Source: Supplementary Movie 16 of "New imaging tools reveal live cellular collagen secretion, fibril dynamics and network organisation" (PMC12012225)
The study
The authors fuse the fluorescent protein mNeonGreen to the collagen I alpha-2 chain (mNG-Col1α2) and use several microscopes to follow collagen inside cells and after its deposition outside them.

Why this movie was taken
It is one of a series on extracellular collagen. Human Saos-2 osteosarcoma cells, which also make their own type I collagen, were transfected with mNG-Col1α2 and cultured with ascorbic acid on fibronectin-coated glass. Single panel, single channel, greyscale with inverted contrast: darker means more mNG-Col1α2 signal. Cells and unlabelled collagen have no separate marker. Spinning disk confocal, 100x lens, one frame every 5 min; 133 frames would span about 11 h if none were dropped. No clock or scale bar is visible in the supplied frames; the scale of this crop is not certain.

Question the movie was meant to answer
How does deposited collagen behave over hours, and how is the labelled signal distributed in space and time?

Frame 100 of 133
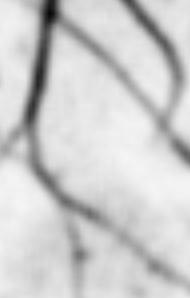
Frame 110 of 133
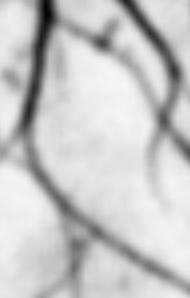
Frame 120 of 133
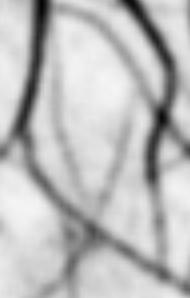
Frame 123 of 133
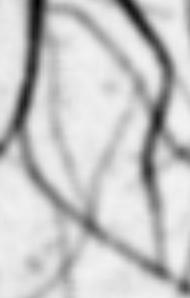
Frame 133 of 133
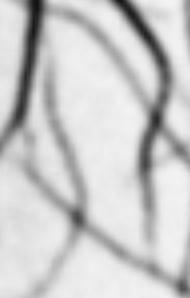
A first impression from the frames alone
Signal spreads along an existing thin fibril with an abrupt end. Seen: the tail first grows as a thin, weak fibril that reaches the second strand. By frame 120 its half nearest the crossing is much stronger and ends abruptly, while the far half stays thin. By 123 the strong part tapers farther along. Inference: a second fibril may advance along the first as a track, or collagen may add processively from one end. Even lateral addition or better focus would not give a sharp end. An alternative the notes missed is a faint side link that seems to meet the tail near the end of the strong part, so the extra signal could be a separate fibril joining there.

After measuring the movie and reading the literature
New collagen advances along an older thin fibril
In one fibril of one recording of living bone-cancer cells, a stronger wave of labelled collagen moved along an already laid thin fibril; the authors already describe this for the upstream part of the very same fibril.

What cannot be settled comes first. One colour and no z data mean that a second fibril on the first cannot be told from molecules added to the first, and the requested 'step of constant height' was not found. What is left is one moving front on one tail (1 of 1), plus the authors' own example upstream on the same strand.

Collagen fibrils made by cells were long known mainly from fixed electron micrographs. This paper watches them grow, and reports that later fibrils run along earlier ones. The first reader picked out a tail that turned strong over its first half and ended abruptly.

The event is real. A thin fibril leaves the crossing around frame 104 and reaches the second strand by about frame 114-116; a stronger signal then runs down the same line. The strong contour moves about 80 px in eight frames, about 0.11 um/min with my estimated scale; the thin tip moved at about 0.09, and the paper's mean is 0.10. Places farther along brighten later (rank correlation 0.87 over 9 neighbouring bins). The same method gives a clean moving front on Movie 14's strand, though that is the same recording.

Several measurements temper this. The edge is sharp only in frame 120. The step grows from 54 to over 110 along the tail, half-rise times are nearly flat over the first 30 px, and the far half brightens too. One reference strand rises modestly after frame 119. These leave room for some even thickening or focus change, but no reference doubles as the tail does.

The side link is unlikely to be the sole source: it shows in frames 119-120, after the tail by the crossing had begun to rise, and the strong end lies beyond the junction.

The finding is already in the paper. Movie 14 registers onto this movie at 0.998 or better with the same frame numbers, so the tail continues the strand of Fig 7A. There the authors mark a second fibril's end moving on an existing one and plot stepwise intensity; text and legend say so. I did not show that their front itself ran on into this tail: it lingers at the bend for over ten frames. Growth along a collagen seed fibril was also inferred in vitro. Figures 6, 9 and 10 were read as captions only.

One side event: in frames 125-127 the thin far part loses contact with the second strand, near a background drop. A snap, recoil or focus change would do. Interest is low because the main finding is the authors' own.

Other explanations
(a) A separate fibril joins through the side link, about 0.08. FOR: the link appears in f119-120 and meets the tail at about y=166-168, near the f120 end (about y=182). AGAINST: its midsection rises above background only at f119-120 (19, then 45), while the tail next to the crossing is already rising in f116-118 (83, 101, 122). The strong end lies about 15 px past the junction and moves on. The link may still add signal.

(b) Even lateral thickening, about 0.05. FOR: the far half also brightens; near-flat half-rise over the first 30 px. AGAINST: later arrival farther out and the f120 edge.

(c) Local focus, tilt or display scaling, about 0.07. FOR: frame-to-frame jitter, the diagonal reference also rises some from f120, and background falls at f123-124 (median 54-52 to 29). AGAINST: the step precedes that fall and no reference doubles. No z data.

(d) One fibril with a tapered tip whose thick part follows: not separable from the best explanation and left open inside it.

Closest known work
Nearest: PMC12012225 (source, opened): same phenomenon, same acquisition, same strand upstream. Left as new: only a further stretch of that fibril at a later time.

PMC2887488 (opened, passages): cell-free electron microscopy and AFM; collagen growth nucleated at broken fibril ends propagates along the seed fibril. Same idea of axial growth on an existing fibril; static and in vitro.

PMC6759523 (opened, passages): GFP-collagen in osteoblasts; fibril and tissue motions; no along-fibril front in the passages read.

PMC6080847 (opened, passages): zebrafish collagen-GFP; new collagen possibly fused onto existing fibrils in wounds; no front tracked in the passages read.

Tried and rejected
Side link as sole source: against, by timing. Even thickening as sole cause: against, by arrival gradient, though the far half does brighten. Duplicated frames: none. A step of constant height: came out negative. Sigmoid edge fit: no stable front in f112, 118, 119 and 124-126. First registration with a template larger than the overlap failed, redone. Tracing the Movie 14 front continuously through the bend into the tail: not achieved.

